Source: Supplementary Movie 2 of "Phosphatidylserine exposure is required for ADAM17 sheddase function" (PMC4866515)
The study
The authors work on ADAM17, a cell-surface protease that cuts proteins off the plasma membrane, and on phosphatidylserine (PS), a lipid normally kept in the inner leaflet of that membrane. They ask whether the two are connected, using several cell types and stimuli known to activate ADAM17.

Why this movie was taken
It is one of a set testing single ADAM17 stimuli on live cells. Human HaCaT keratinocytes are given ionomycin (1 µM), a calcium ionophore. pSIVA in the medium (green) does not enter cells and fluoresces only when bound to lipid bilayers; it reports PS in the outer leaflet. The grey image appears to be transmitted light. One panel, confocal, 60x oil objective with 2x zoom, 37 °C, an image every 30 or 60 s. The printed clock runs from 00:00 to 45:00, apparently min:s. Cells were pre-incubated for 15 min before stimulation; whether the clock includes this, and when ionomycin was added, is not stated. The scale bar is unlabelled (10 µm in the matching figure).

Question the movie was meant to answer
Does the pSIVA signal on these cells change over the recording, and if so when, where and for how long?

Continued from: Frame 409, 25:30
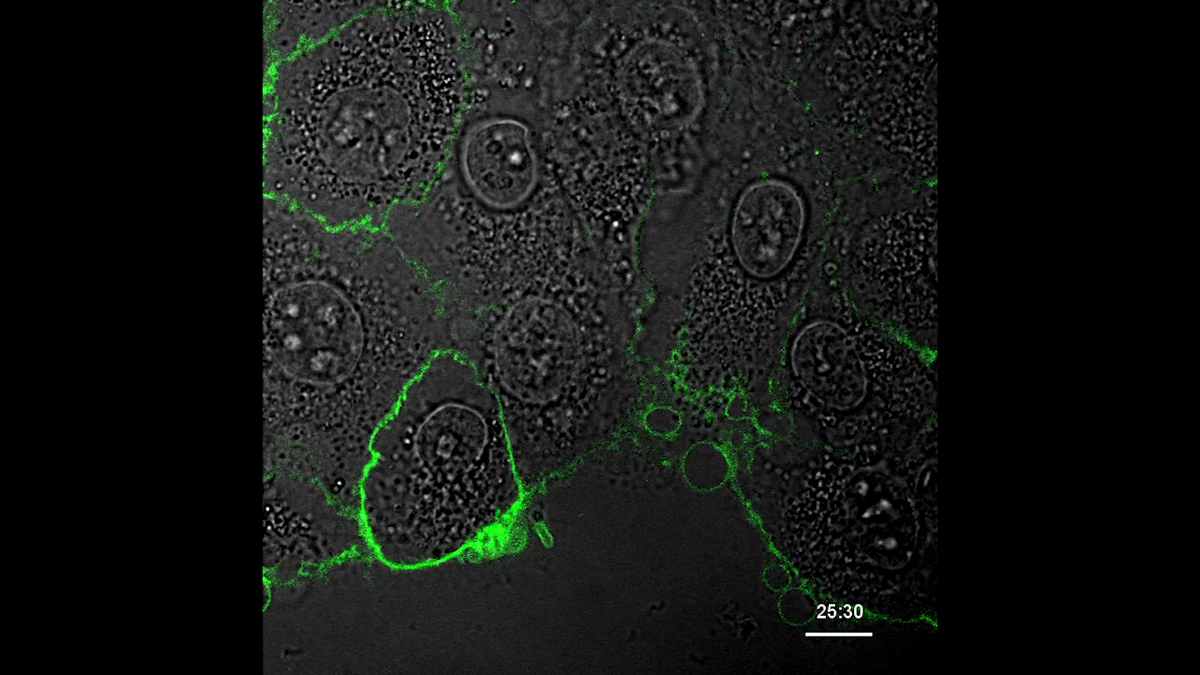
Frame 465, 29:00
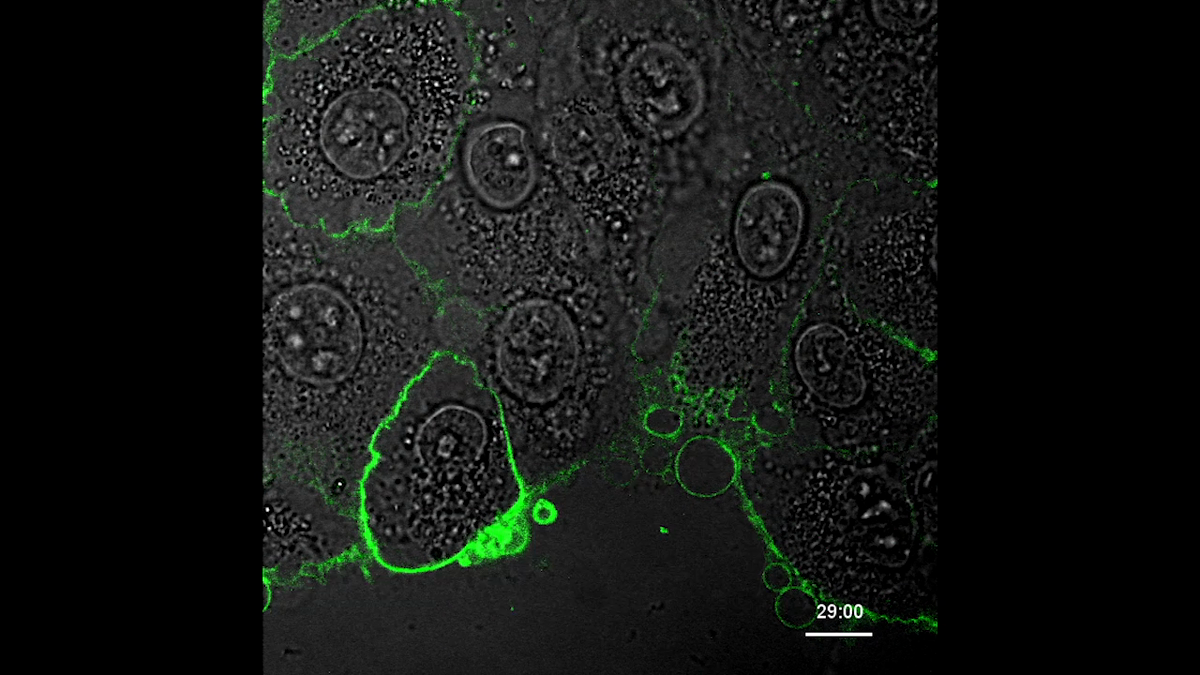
The keratinocytes keep their blebs under sustained calcium load, but bleb growth is now slowing. The sphere at the central free edge widens by about a quarter, from 7 to 9 µm, with most of the gain before 27:30, and keeps a thin, continuous pSIVA rim. Internal pressure was probably still driving fluid and PS-exposing membrane into it, against rising resistance. The two spheres on the lower-right cell barely change size, so a focal shift alone is a poor explanation. Fainter rings appear beside the growing sphere from about 27:00, probably new blebs.

At the dome-shaped cell's corner, the pSIVA-positive tube lengthens until 26:00, then is replaced by 26:30 with a compact ring that stays put and brightens. The tube may have rounded up or tipped end-on; its fixed position suggests a tether or adhesion. The neighbouring bleb cluster becomes denser.

The granule-ringed cell's rim loses roughly a third of its signal, while the central cell's right border, already weak, stops fading. The smooth bulge keeps its outline to 26:30 and then loses it by 29:00 although a granule-free area remains. Substrate marks now begin to change focus slowly, so the bulge may be leaving the focal plane or flattening, and PS return is still unproven. Nuclei go on contracting.

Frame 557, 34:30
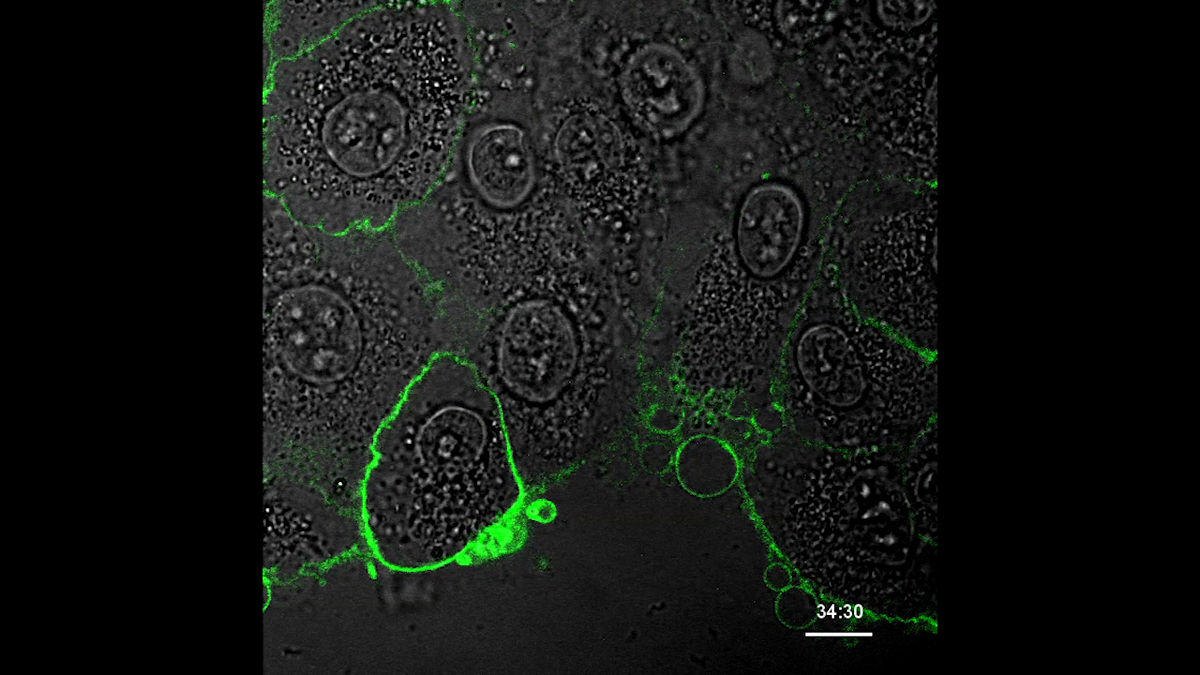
The keratinocytes have reached a plateau: PS stays exposed some 18 min after onset, but blebbing has nearly stalled. The central sphere, whose growth had slowed by 28:00, stays at about 9 µm, and the two spheres on the lower-right cell hold their size. Pressure across the bleb membrane has probably equalised, or the membrane supply has run short. None of these spheres retracts, so cortical repair still seems to be failing. Organelles also remain still, which means that normal traffic has not restarted.

The dome-shaped cell keeps its continuous pSIVA rim, which suggests that its scramblases still outpace flippases. The granule-ringed cell's rim, after its earlier decline, also levels off. The dome cell's bleb cluster fills in, while the neighbouring ring shifts slightly toward the cell and gains a small side lobe by 34:30, perhaps by budding or by contact with another vesicle. A short positive rod also strengthens at the cell's lower left margin, possibly a membrane tether.

The oval ring beside the central sphere and the nearby mesh weaken. Further nuclear outlines emerge in the upper sheet over the same minutes, and substrate marks change focus slowly, so focus drift is a rival to PS return here.

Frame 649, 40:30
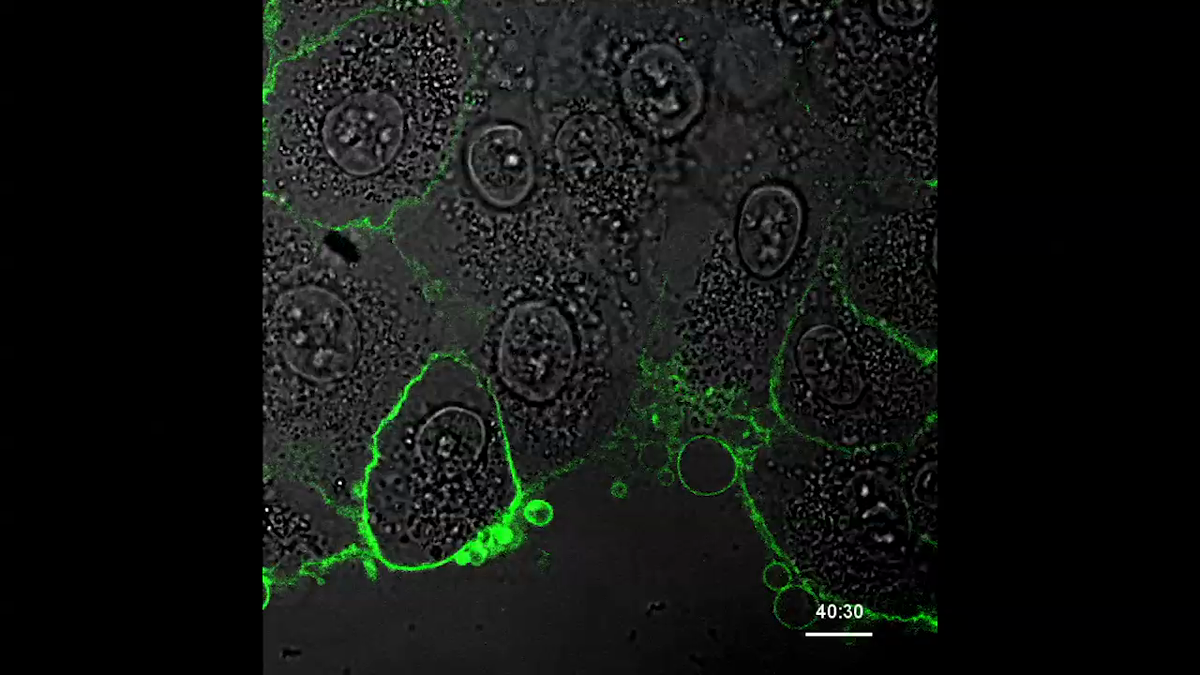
The keratinocytes keep PS exposed about 24 min after onset, and exposure still changes locally within the plateau. In the right-hand cell, the left and lower border strengthens steadily, by roughly 40–75%, into a nearly continuous pSIVA line by 40:30, while the thin arc above it fades. Late local scrambling or membrane folding could produce this. Nuclear outlines barely change, but marks on the bare substrate shift focus steadily over these minutes, so slow focal drift may bring some membrane into the plane and take other membrane out of it. General bleaching or uniform PS return does not fit.

Large blebs remain stalled: the central sphere and the pair on the lower-right cell hold their size and neither retract nor visibly burst. The dome-shaped cell's bleb cluster resolves gradually into separate rounded bodies, and the neighbouring ring loses its side lobe by about 37:30, so that lobe was probably reabsorbed or fused rather than shed. The oval ring beside the central sphere fades by 36:30. A small pSIVA-positive ring appears off the free edge by 38:30 and stays put, probably a tethered or settled vesicle. Nuclei remain unlabelled, without clear signs of lysis.

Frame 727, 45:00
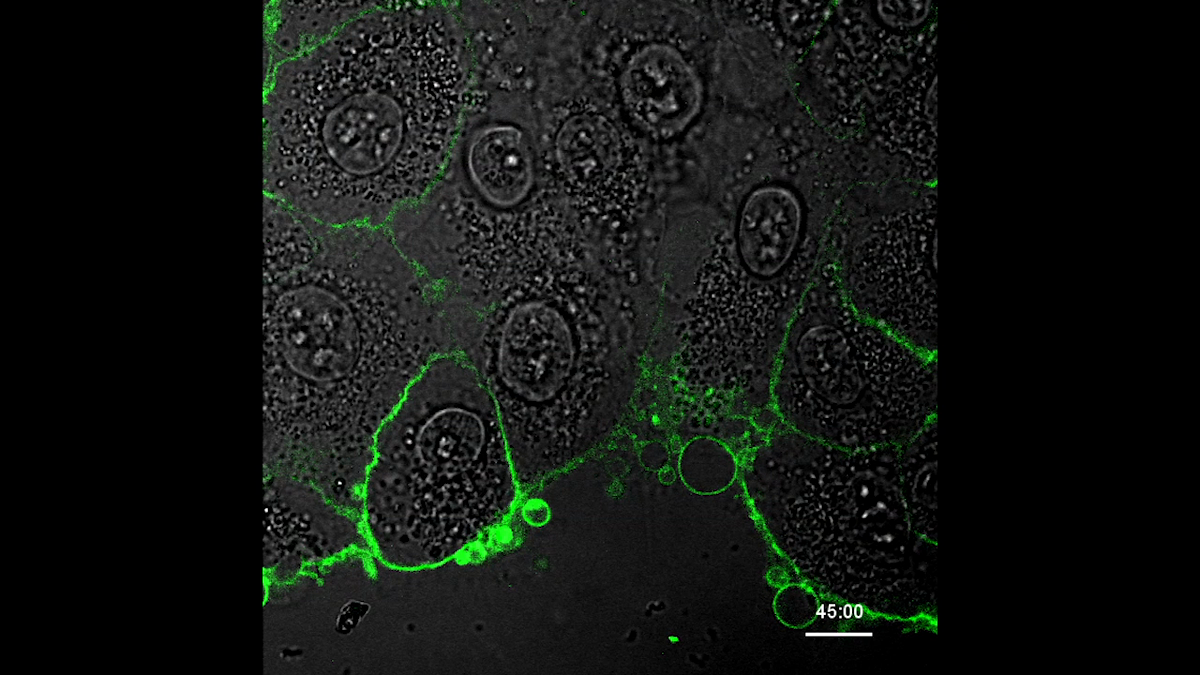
The keratinocytes hold PS on their surface to the end, about 29 min after onset, so this calcium stimulus gives lasting, uneven exposure with no sheet-wide recovery. The lower-right cell gains most: pSIVA along its free margin rises by about a third to a half and its bleb rims brighten. The dome cell's right-hand neighbour gains a weak line along its free margin. The dome-shaped cell's outer corner stays bright while its upper rim declines slightly, and the granule-ringed cell does not change. Slow, late scrambling could explain the gains, though continuing focus drift could contribute.

The large blebs keep nearly the same size, but the smaller sphere on the lower-right cell changes quickly: its interior is dark until 43:00, shows weak pSIVA at 43:30 and fills progressively to 45:00. Its membrane may have become leaky, admitting probe to internal membranes, or folded membrane or a vesicle may now overlap it. Its larger neighbour stays dark inside, so any leak is local. Nuclei have shrunk to roughly two-thirds of their projected area at 22:00 but remain unlabelled, and organelle movement has not resumed. There is no clear sign of whole-cell rupture; pSIVA alone cannot show whether these cells will recover or die.

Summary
HaCaT keratinocytes normally keep PS in the inner leaflet: flippases return it, and calcium-activated scramblases stay mostly closed. Until 15:00, these cells hold that asymmetry and stay motile: the sheet creeps toward its free edge over fixed substrate marks, granules keep moving, and pSIVA marks only small spots, mainly along one shared border. At 15:00 the field jumps and is refocused, probably when ionomycin was added. By 16:00 granule movement nearly stops in the granule-ringed cell and PS appears at several borders, as expected if calcium locked organelles in a changed actin network (known from other cells, PMC5140269) and opened scramblases. Exposure spreads over a central cell by 16:30 and reaches much of the sheet by 19:00, each cell with its own delay. Some borders fade from 18:00, one steeply at 21:00–23:00, while others strengthen. From about 20:00, and clearly by 22:30, PS-positive blebs form, probably because calcium weakens membrane–cortex attachment. The largest free-edge sphere grows from 3 to nearly 9 µm between 23:30 and 28:00, then stalls without retracting. Nuclei become distinct and contract. PS remains exposed to 45:00, with late local gains, and organelle movement does not resume. Calcium, scramblase and ADAM17 activity were not measured here.

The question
Yes, pSIVA binding rises strongly and lasts. Cells are almost unlabelled at 00:00; dotted border signal appears by 16:00, widespread rims by 19:00–21:00, and bright rims with labelled blebs at 29:00. Exposure persists unevenly at 45:00, about 29 min after onset. It concentrates at cell borders, free margins, one central mesh and blebs, while nuclei stay unlabelled. The movie clearly answers whether, when and roughly where PS appears. It answers duration only partly: there is no sheet-wide recovery, but recording stops. Focus on the substrate holds from 15:00 to about 23:00, so early fading is real change at those sites; after that, slow focus drift may contribute to losses and gains. Attribution to ionomycin is supported by the handling jump at 15:00 and by the study's other recordings on the same clock, which also stay largely dark until after 15:00, but the addition time is not stated and no vehicle control is shown.

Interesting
The granule-ringed cell stops its granules by 16:00 yet shows no clear PS rim until about 18:00, up to two minutes after the central cell. Calcium had probably entered already, so the delay may lie in calcium level or scramblase activation. The order is fairly certain, its cause unknown. Image a calcium dye and labelled actin with pSIVA, then stain the same cells for ANO6 and INF2 or knock them out.

Large free-edge blebs grow for about five minutes, then persist for over 15 minutes without retracting, which suggests failed cortical repair and equalised pressure. I am confident of the persistence, less of the mechanism. One small bleb gains internal pSIVA from 43:30, perhaps a local leak. Image labelled actin and ezrin, alter osmolarity, add a membrane-impermeant dye, and wash out ionomycin with a calcium chelator.

Three measured nuclei lose about a third or more of their projected area between 22:00–23:30 and 45:00. Their contraction is clear, but it could be true volume loss or rounding upward as cytoskeletal tension falls. Label chromatin and lamin, and take z-stacks to measure nuclear volume.

